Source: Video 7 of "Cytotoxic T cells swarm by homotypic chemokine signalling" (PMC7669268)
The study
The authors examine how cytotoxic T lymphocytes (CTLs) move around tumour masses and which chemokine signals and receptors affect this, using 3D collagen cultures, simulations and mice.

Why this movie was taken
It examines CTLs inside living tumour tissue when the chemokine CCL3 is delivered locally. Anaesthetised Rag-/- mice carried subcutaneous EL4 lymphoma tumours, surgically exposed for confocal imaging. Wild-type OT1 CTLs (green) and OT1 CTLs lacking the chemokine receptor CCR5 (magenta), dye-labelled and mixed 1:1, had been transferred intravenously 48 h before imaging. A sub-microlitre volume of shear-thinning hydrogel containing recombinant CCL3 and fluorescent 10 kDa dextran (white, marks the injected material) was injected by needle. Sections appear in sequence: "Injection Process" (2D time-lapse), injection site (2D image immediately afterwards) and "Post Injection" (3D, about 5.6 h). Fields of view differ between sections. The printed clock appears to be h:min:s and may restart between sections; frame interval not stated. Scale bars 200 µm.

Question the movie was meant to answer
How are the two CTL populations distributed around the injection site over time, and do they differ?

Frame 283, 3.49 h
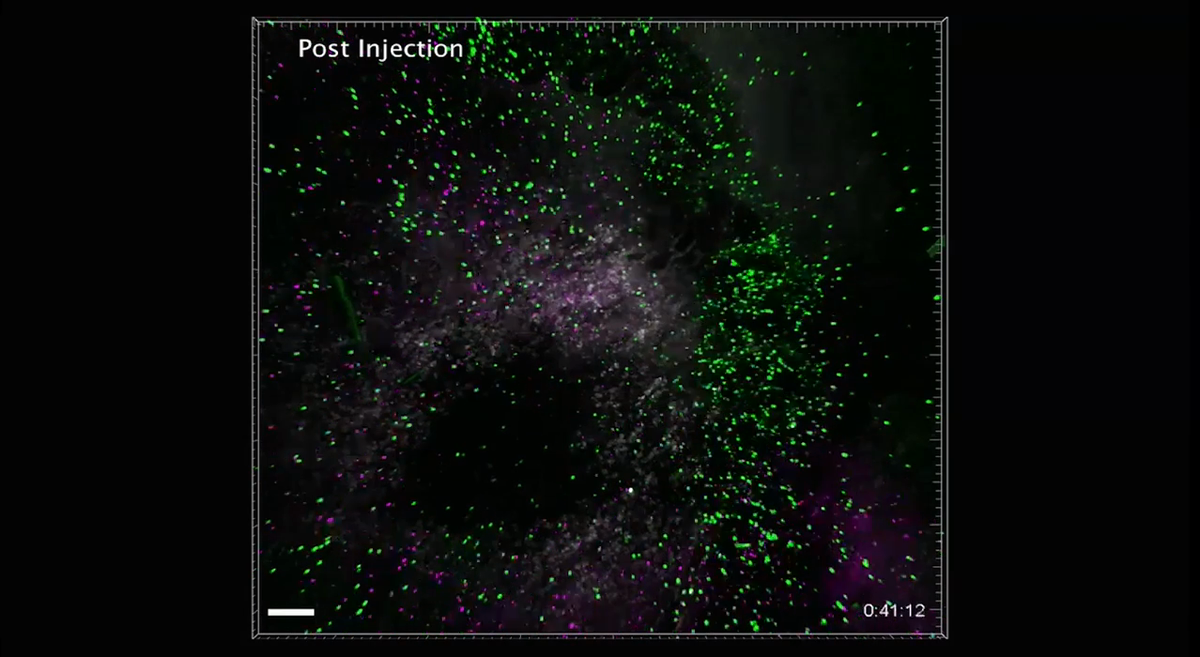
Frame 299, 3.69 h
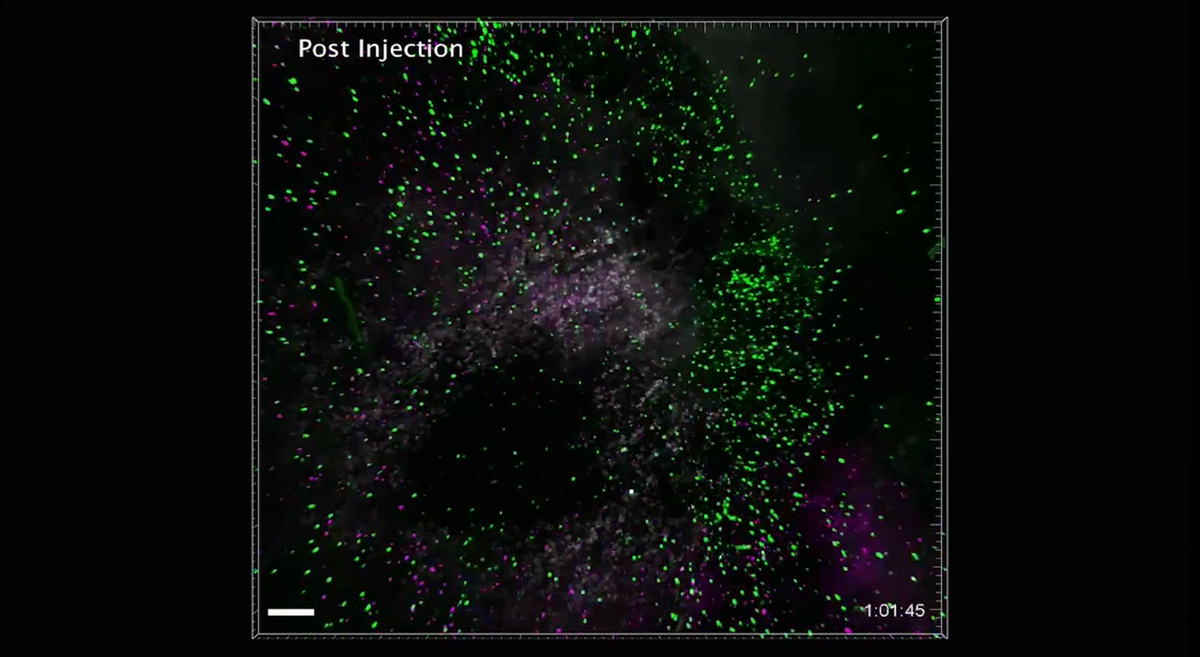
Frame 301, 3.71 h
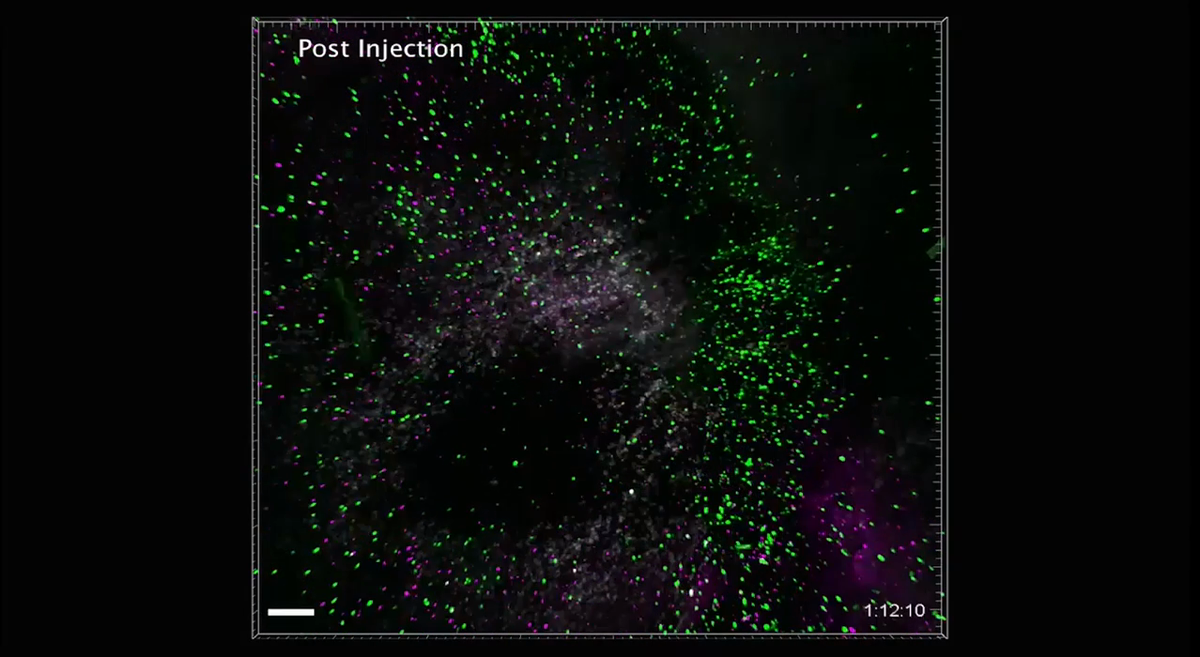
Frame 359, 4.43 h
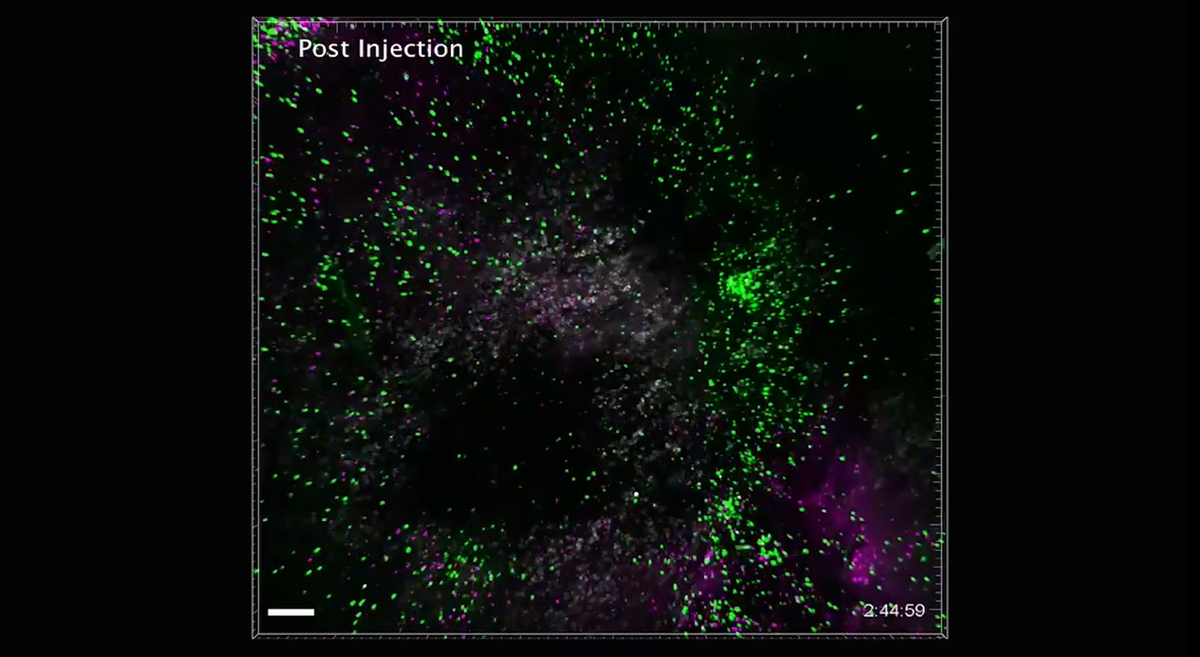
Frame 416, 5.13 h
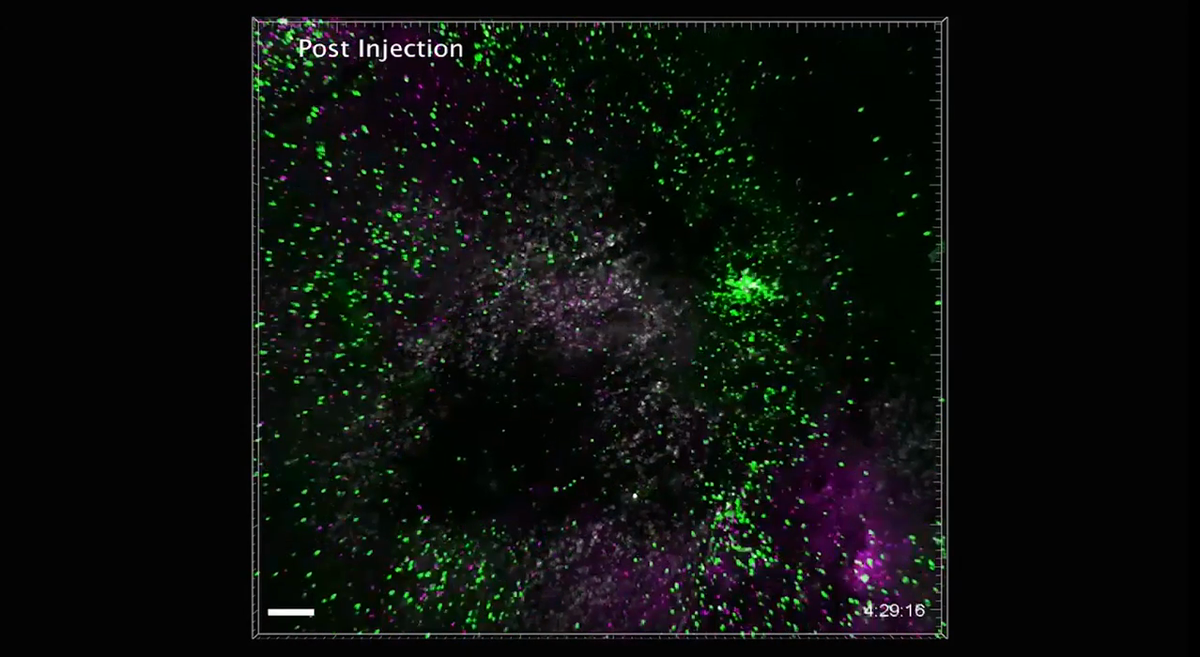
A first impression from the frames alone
Wild-type CTLs condense into one stable knot at a new site, not at the tight cluster already present. Seen: the injection-site image and early 3D view show a small tight wild-type cluster touching a dark body. The later knot instead grows roughly 200 µm away, deeper in the band (my estimate from the scale bar). Both spots are visible near clock 1:22. The new one then dominates while the older one loosens. The knot stays put for hours while nearby landmarks barely move. Inference: initial crowding alone does not choose the winning site. A local trigger such as a cell encounter, antigen, a damaged cell or matrix-bound CCL3 could start self-reinforcing gathering. Known from other work: antigen-engaged CTLs release CCL3/CCL4. Whether this EL4 tumour carries OT1's antigen is not stated.

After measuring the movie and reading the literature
Killer T cells gather at a new spot
In one mouse tumour injected with the chemokine CCL3, the tightest starting cluster of killer T cells thinned out while a lasting cluster grew about 180 µm away, in a patch that was already crowded; what chose that spot cannot be told from this movie.

The cause of this event cannot be tested here: there is one mouse, no gel-only control, no CCL3 image and no cell tracks. What follows separates the sight from the cause.

Seen: wild-type killer T cells lie in a dense band beside the injected gel. The tightest group touches a dark body of the injection track. Over three hours a knot builds about 180-200 µm away and stays until the end. The recording has 33 time points about 10 min apart. Both clusters are separate density peaks at 11 of 11 time points from 0.35 to 2.07 h (6 of 11 with coarser smoothing). The early cluster moves by no more than about 5 px and the knot centroid varies by 9 µm. Green coverage at the knot rises from 0.16 to 0.76 while the surrounding ring stays near 0.1 and the old cluster falls from 0.37, with a rebound to 0.33 at 2.1 h, to mostly below 0.1. None of 67 comparable discs elsewhere in the band gained as much. The old cluster could supply at most a fifth of the gain. Drift of one into the other is excluded.

Against the stronger story: the knot site was already crowded, with only 1 of 67 separate discs as dense at the start, and a dense neighbouring patch thinned just before the knot grew and may have fed it. So the tightest cluster did not win, but crowding still mattered. A second, weaker focus formed lower down. Late mixed-colour signal matches a small CCR5-null cluster in the published panel, unless it is bleed-through.

Untested: why there. The site lies about 170 µm beyond the dextran margin and 560 µm from its brightest point, yet near the gel's entry track. I favour retained CCL3 or another niche acting on a crowded wild-type patch (about 0.45). Adhesive clumping, known in tumours, is a serious rival. Antigen-started amplification is possible, but the paper labels the tumour non-cognate and finds no relay by bystander cells. Damage remains possible.

The source paper pictures the knot in Figure 5—figure supplement 3C, but the text read does not describe it and only whole-field values are plotted. The nearest opened work is positive-feedback CD8 clustering round infected liver cells. What remains new is modest: one example of one cluster fading as a nearby one grows, hidden by field-wide averages. Three ex vivo movies showed nothing similar at the frames viewed, but are not a fair control.

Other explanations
1) Self-reinforcing CTL recruitment started by a rare antigen or cell encounter: about 0.2. For: hours-long growth at a fixed point; known CCL3/CCL4 feedback. Against: Fig 5 supp 3A labels the tumour non-cognate; CTLs exposed to cognate supernatant did not upregulate CCL3/CCL4; no pioneer cell resolvable. 2) Adhesive clumping or trapping of an already crowded patch, without chemotaxis: about 0.2. For: second to almost nothing in starting density (1 of 67 discs); neighbouring patch could feed it; LFA-1/ICAM-1 CD8 aggregates known in tumours. Against: the tightest cluster loosened in the same tissue. 3) Needle damage, dying cells or a vessel: about 0.1. For: beside the injection track. Against: no marker. 4) Old cluster drifting into the knot, registration or focus artefact: under 0.05; opposed by coexisting peaks at 11 of 11 time points, stable landmarks and the area balance.

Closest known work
Nearest opened: PMC6764016 (passages): CD8 clusters round malaria-infected hepatocytes, explained by a positive-feedback model, forming within hours; non-specific cells join but no evidence they drive it. Same: feedback-like CD8 clustering. Differs: liver, known target. PMC7669268 (source, opened): CCL3/CCL4-CCR5 swarming at cognate targets; knot pictured only. PMC6143661 (opened, parts): activated OT1 CD8 cells form LFA-1/ICAM-1-dependent aggregates in mouse tumours, near CD11b cells; fixed tissue images, no CCL3 gel. Not opened, abstract openings only: PMC7372224 (neutrophil swarms need mutually reinforced damage signals), PMC8442869 (antigen-triggered CCL3/4/XCL1 burst with arrest of memory CD8 cells in monocyte clusters). What is left as new: a time course in which one CTL cluster fades and a nearby one grows in a CCL3-injected tumour; not found in 6 searches, n = 1.

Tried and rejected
Drift of the old cluster into the knot: rejected. Stage drift, spliced frames, general brightening: rejected. Dextran peak marking the knot at the start: rejected; the later 'white' maximum there may be magenta-green overlap, bleed-through or dextran uptake, not separated. 'Crowding is irrelevant': not upheld (1 of 67 discs as dense; band-wide early-late Spearman 0.44 on a smoothed, non-independent grid). 'Only one knot': not upheld, second focus. Purely wild-type knot: weakened. Feeding from the adjacent patch: not excluded. Single-cell tracking and exact cell number: not attempted, 10-min steps and a projection 95-100% filled at the core.

